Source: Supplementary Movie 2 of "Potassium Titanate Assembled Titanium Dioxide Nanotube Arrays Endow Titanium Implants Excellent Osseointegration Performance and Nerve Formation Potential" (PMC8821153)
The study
The authors make titanium surfaces carrying TiO2 nanotube arrays, with or without potassium titanate (K2Ti6O13) nanorods that may release potassium, and test how stem cells behave on them. Neural stem cells (NSCs; mouse, judging from the PCR markers) are one of the cell types tested.

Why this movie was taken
It is the control for a functional test of the cells. NSCs were grown for 7 days on an ordinary tissue culture plate (TCP), not on the nanostructured surface, loaded with the calcium dye Fluo-4 AM (green, brighter when intracellular calcium rises), stimulated with the neurotransmitter GABA and filmed by confocal microscopy. Single green-channel view with black margins. The methods give imaging at 1 Hz; many frames in the file are repeats. The moment of GABA addition, a clock and a scale bar are not given.

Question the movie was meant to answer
Does intracellular calcium in NSCs grown on plain culture plastic change when GABA is applied, and if so when and in which cells?

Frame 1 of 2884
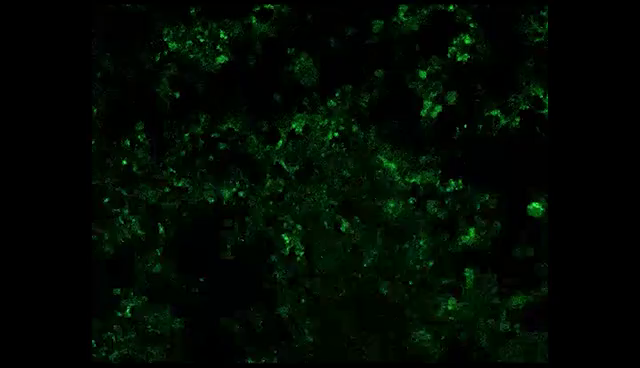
The cells are described as mouse neural stem cells (NSCs) after a week on plain culture plastic, probably a mixture of progenitors and whatever neurons or glia have begun to differentiate. Resting cells hold cytosolic calcium near 100 nM by pumping it out or into the ER, so opening a channel or releasing the store raises it within seconds, and Fluo-4 brightens. GABA tests whether that machinery is in place. In other work, immature neural cells accumulate chloride through NKCC1, so GABA-A receptors let chloride out, depolarise the membrane and open voltage-gated calcium channels (PMC4085902). Mature neurons expressing KCC2 usually hyperpolarise instead, and cells lacking receptors or calcium channels should stay silent. The movie therefore asks how many cells have a working path from receptor to calcium.

The surface itself is in doubt. The paper's companion movie, captioned as NSCs on titanate nanorods, shows this same field of cells with the same signal history, so one of the two captions must be wrong, and this file has no separate recording to serve as its comparison.

The cells lie in clumps and loose, patchy sheets separated by empty substrate. Most carry weak Fluo-4 signal, consistent with low resting calcium, while some clusters, a few rounded cells and one small bright body in an outlying loose group are brighter. Those could have higher calcium, but thicker clumps, uneven dye loading or damaged, leaky cells would look the same in a single-wavelength dye. This frame is a provisional baseline, since GABA timing is unknown; only changes within the same cells will report a response.

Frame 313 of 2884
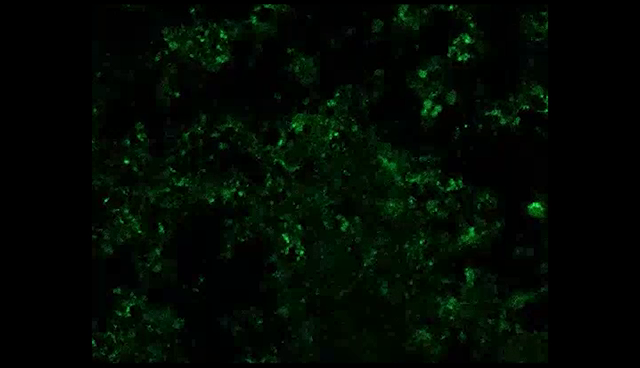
Nearly all cells are holding calcium steady: influx and leak from the ER are apparently balanced by pumping, and no cell or cluster shows a lasting rise in Fluo-4. The same clumps, the group of rounded cells and the isolated bright cell near the edge keep their rank in brightness, and no wave crosses the central sheet. The whole field brightens by only about 3% over the first 40 frames while its fine texture softens, which fits the compressed video settling better than a shared response.

The exception is the small bright body in the outlying loose group. Its signal falls to well under half, rises again around frame 200 and fades and returns once more, while it shifts by more than its own width against neighbours that stay put. It is less than half as wide as the rounded cells, so it is probably a small loosely attached cell or a cell fragment. Calcium spikes could make it flicker, but so could moving in and out of the focal plane.

Most patches end slightly dimmer, probably through bleaching or dye loss. The lasting brightness of the rounded cells argues against brief spikes as its cause and fits heavy dye loading, thickness or chronically raised calcium in stressed cells. Either GABA has not yet arrived, or it has and these cells have not raised calcium detectably.

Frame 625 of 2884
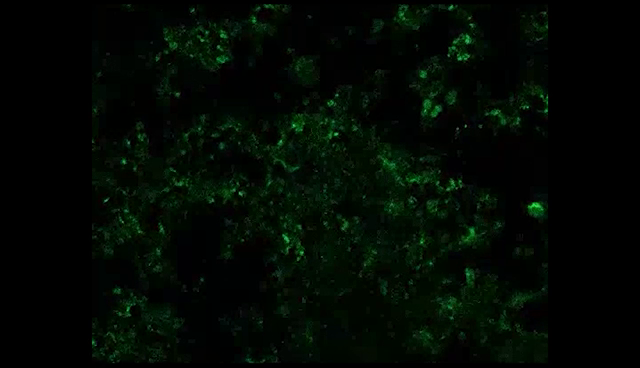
The cells still keep calcium near its starting level, and none shows a rise in Fluo-4 that builds and persists. The rounded group, the isolated bright cell and the band along the sheet's edge keep their relative brightness, while small differences within the sheet come and go like compression flicker. No signal spreads from cell to cell, so there is no sign here of a coordinated calcium wave, whether fed by entry through membrane channels or by release from the ER.

The small bright body in the outlying group now spends most of its time dim, about a third below its typical level so far. A cell that has pumped its calcium back down would look like this, and so would a loose body that has settled out of focus; its neighbours show no matching change.

The rest of the field dims slowly and together, by about 5%. Bleaching or dye loss is a likelier cause than active calcium removal, because no preceding rise is seen. The clumps also stay in place, with no jolt or focus jump to mark the addition of fluid, although gentle delivery might leave none. This extends the quiet baseline, or the lack of response if GABA is already present, but cannot show whether these cells lack GABA receptors, depolarising chloride gradients or calcium channels.

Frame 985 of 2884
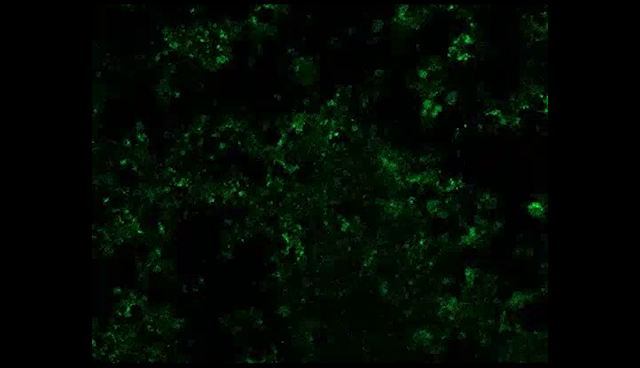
The cells remain quiet: none shows a sustained rise in Fluo-4, and no signal spreads through the central sheet or between clumps. The rounded group, the isolated bright cell and the band at the sheet's edge keep their places and ranking, while the field loses another 2 to 3% of its signal, a slow drift that still fits bleaching or dye loss better than calcium removal. The small outlying body brightens again in bouts, most strongly around frames 760 and 880, and falls back between them, with no answer from its neighbours.

No bright cell abruptly empties of dye, as one would if its membrane ruptured. The isolated bright cell does fade faster than the field, by about a tenth and mostly in its dimmer part, so it may be leaking or bleaching slowly, or turning slightly out of focus.

The silence has a limit. Fluo-4 has a nominal calcium Kd of 345 nM, and its effective Kd in cells can be well above that (PMC5072694), so near resting levels it reports a rise far better than a small fall. If GABA were already present and hyperpolarising or shunting these cells, calcium might barely move and the movie would look just like this. A missing rise therefore does not show that GABA receptors are missing.

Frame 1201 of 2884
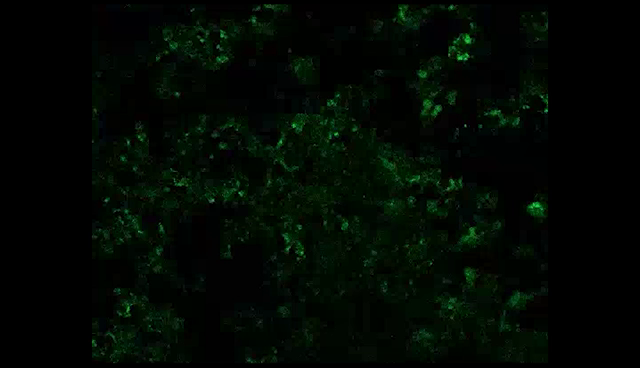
The cells again show no lasting calcium rise in any cell or clump, and no wave crosses the sheet. The rounded group, the isolated bright cell and the sheet's edge band keep their order, so the brightest cells still retain their dye. The small outlying body stays at a middling level.

The one difference is a sudden step at the very end. Within five frames or fewer, more than half of the cells and clumps across the field lose over 5% of their Fluo-4 signal, the edge band, the upper clump and the rounded group included, while the central and lower sheet keep nearly the same average signal and only change in texture. Some cells, including the isolated bright one, brighten at that same moment. Bleaching is gradual and cannot make such a step. A bath-wide calcium fall should not spare the sheet or brighten other cells, and Fluo-4 is poor at reporting falls from rest. The dimmed areas also turn blocky, so the video encoder redrawing the picture is by far the likeliest cause. The step should not be taken as the moment GABA arrived.

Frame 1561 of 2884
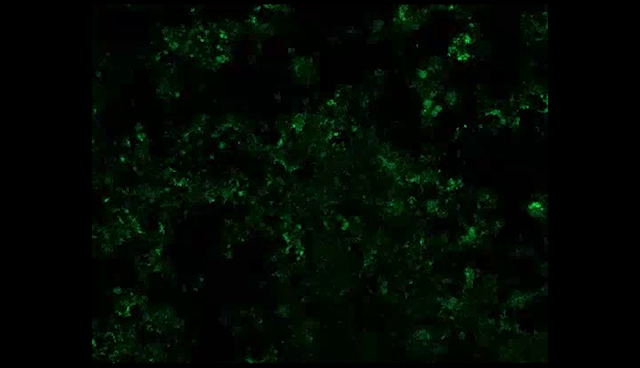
The cells still hold calcium near rest, with influx, leak and pumping in balance. No cell in the sheet or clumps shows a Fluo-4 rise that builds and lasts, and none passes a signal to its neighbours. The rounded group, the isolated bright cell and the sheet's edge band keep their order, so the brightest cells still retain their dye.

After the sudden step, about 70% of the lost signal returns across the field over the next 100 frames, most clearly in the edge band, and slow dimming then resumes. Calcium that had been driven down and was leaking back could give such a curve, but the picture also settled in this gradual way at the very start of the movie. The step and its recovery therefore fit the encoder redrawing the picture and refining it, not a dip in calcium. The centre of the sheet does not share the recovery and ends a little fainter, probably through bleaching.

The small outlying body is mostly dim, with short bright bouts around frame 1450 and just after 1500 that fade again, so its signal is still unstable and still unmatched by its neighbours. With GABA timing unknown, the silence elsewhere cannot be called unresponsiveness.

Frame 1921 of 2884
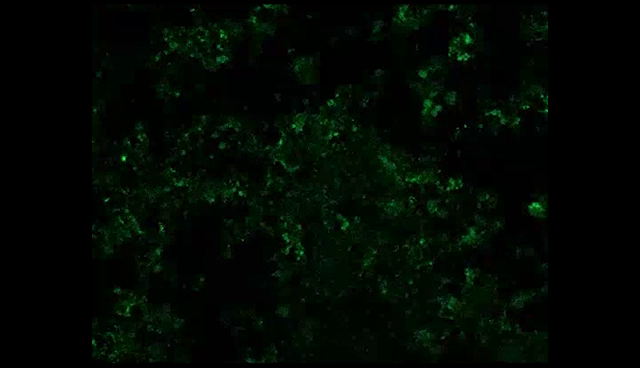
The small body in the outlying loose group, beyond the end of the sheet farthest from the isolated bright cell, becomes bright more often: from about frame 1770 its Fluo-4 signal is usually high, though it still drops out briefly, as near 1830. This is not a first response. It was as bright at the start of the movie and in short bouts since, so it is returning to a level it has already shown.

If it is a small living cell, calcium entry or ER release is probably being reactivated in it, spontaneously or because it is losing calcium control. It has shifted by more than its own width during the movie while nearby cells stayed fixed, so a loose cell or fragment coming back into the focal plane would look the same. Its neighbours stay dim and no wave follows, so nothing is being passed on through gap junctions or released ATP. GABA in the bath should reach many cells together, and a lone, intermittent body that flickered from the start is weak evidence for a response.

Elsewhere the cells stay quiet: the rounded group, the edge band and the isolated bright cell keep their places, and the field dims by 2 to 3%, as bleaching would do.

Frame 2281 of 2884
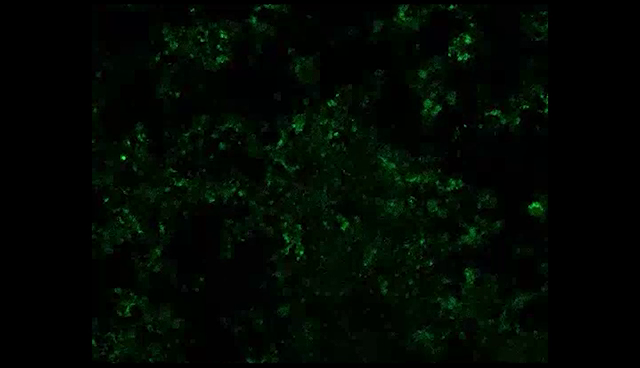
The small body in the outlying loose group stays brighter than in most of the movie so far, although its Fluo-4 signal still varies: it weakens by about a third for a stretch late in the interval, around frames 2160 to 2240, and is bright and compact again at the end. It no longer falls to the low levels seen earlier. If it is a living cell, calcium may be settling at a raised level that pumps only partly clear; if it is a loose fragment, it may simply have come to rest in the focal plane, since its position also wanders less now than early on. The dip is too small in so small a body to count as clearance followed by a second rise. Its neighbours still do not follow.

The other cells show no lasting rise. The sheet's edge band, the rounded group and the isolated bright cell persist, while grains within the sheet flicker without order. The field dims by another 2 to 3%, so bleaching or dye loss remains plausible. One unsettled body is not evidence of a population response to GABA, and spontaneous activity would look the same.

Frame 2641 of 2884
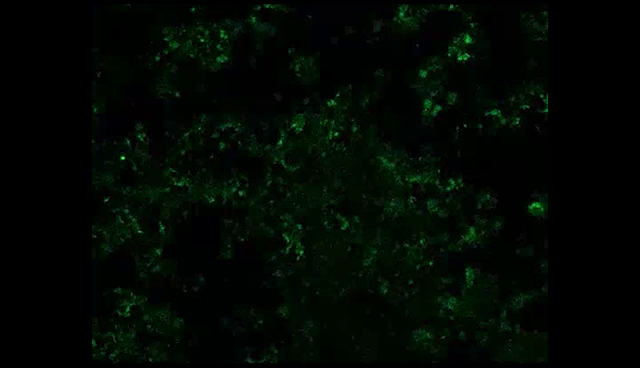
The small body in the outlying loose group now keeps a raised, compact Fluo-4 signal throughout, with no return to its earlier low levels. In a living cell, such a plateau would need continued calcium entry or weak clearance, probably from stress in a rounded cell. A dye-filled fragment resting in focus would look the same. It keeps its dye, so if it is a cell its membrane has probably not ruptured, and its neighbours do not follow.

The remaining cells show no lasting rise and no spreading wave. At frame 2401 a second sudden step occurs: within five frames or fewer, over half of the cells and clumps lose more than 5% of their signal, and about two thirds of the field's loss returns over the next 50 frames. It comes exactly 1,200 frames after the first and has the same shape. Cells have no reason to keep time with the file's frame count, so the regularity identifies the video encoder's periodic refresh as the cause of both, not GABA or calcium removal.

The sheet's weakly loaded centre ends fainter, which bleaching or dye loss explains well enough. A collective response to GABA is still not detectable this late, but its addition time remains unknown.

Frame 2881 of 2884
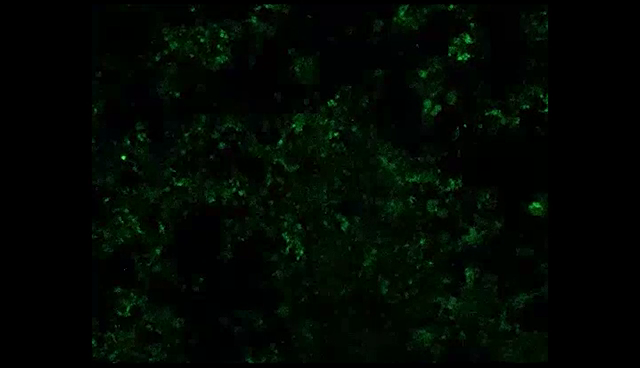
The cells end the movie as they spent most of it, with no cell in the sheet or clumps showing a new lasting Fluo-4 rise and no wave spreading. The small body in the outlying group stays bright to the last frame while its neighbours remain dim. That fits a calcium plateau from stress, or a loose cell or fragment now resting in focus, better than repeated firing. Over the whole movie the field has lost about a quarter of its signal, smoothly apart from the two encoder steps, as bleaching or dye loss would do.

If GABA was added during this recording, as the study's design implies, it evoked no detectable shared calcium rise in these cells. They may lack GABA-A receptors, a depolarising chloride gradient or voltage-gated calcium channels. A rise of half or more in a single cell, lasting 50 frames, would almost certainly have stood out; rises of a fifth would mostly have been lost in the flicker. Without a later stimulus such as ionomycin or high potassium, the movie cannot show that the loaded dye and calcium channels would have reported a rise. Nor can the silence be credited to plain plastic, because the same recording also carries the nanorod caption.

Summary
Neural stem cells keep cytosolic calcium low by pumping it out or into the ER. GABA can raise it if GABA-A receptors, a depolarising chloride gradient and voltage-gated calcium channels are all present; Fluo-4 reports the end of that chain. Times are frame numbers, because frames repeat and no clock is shown.

At frame 1 the cells lie in clumps and patchy sheets, mostly with weak signal, while a few rounded cells are brighter. To the end of the movie no cell in the sheet or clumps shows a lasting rise and no wave crosses the sheet. The field loses about a quarter of its signal smoothly, as bleaching or dye loss would do. Two sudden, partly reversed drops, at 1201 and 2401, are exactly 1,200 frames apart and come from the video encoder, not from the cells. One small body in an outlying group is bright at the start, flickers and shifts by more than its own width, is mostly dim from about 400 to 600, brightens in short bouts, and is usually bright from about 1770 and steadily so after about 2280. Its neighbours never follow.

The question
The movie answers this partly. The cells show no detectable shared calcium rise: among about 290 bright spots followed through the movie, only the small outlying body ends more than 5% brighter than it began or shows large transients. A single-cell rise of half or more lasting 50 frames would almost certainly have been seen; rises of a fifth or less, briefer ones and small decreases could be missed. Because the small body flickers from the start, spontaneous activity, stress or movement through focus explains it better than GABA.

"When" cannot be answered, because the moment of GABA addition is unknown and no frame marks it. "On plastic" is also unsettled: the companion movie captioned as cells on nanorods is the same recording, so one caption is wrong and the two files cannot be compared as treatment and control. In other work, progenitors and neuroblasts beside the brain's ventricles, loaded with Fluo-4 and imaged at 1 to 2 Hz, showed calcium rises when nearby, mostly GABAergic, neurons fired (PMC3904109), so the method can reveal such activity. Without a positive control, silence here does not prove that these cells lack functional GABA receptors.

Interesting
1. The small outlying body may be a stressed or spontaneously active cell, or a dye-filled fragment drifting through focus; it is less than half as wide as the rounded cells. Its flicker and movement are clear, their cause a guess. Z-stacks, a death dye and calcium-free medium would separate these.

2. The isolated bright cell is uneven from frame 1, when its brighter side is about 1.7 times the rest, and becomes more so, about 2.4 times by 2881, because its dimmer part loses half its signal while the brighter side loses under a third. Dye held in organelles may outlast cytosolic dye, or the cell may be tilting out of focus; it is larger than the rounded cells and may be a tight clump. The pattern is clear, its cause uncertain. Z-stacks with ER and mitochondrial markers would test it.

3. Signal differs persistently between clumps and the sheet. Different cell states with different resting calcium or dye retention could cause this, but thickness could too. The pattern is clear, the cause a guess. Ratiometric Fura-2, an ionomycin endpoint and nestin, Tuj1 and GFAP staining would test it.

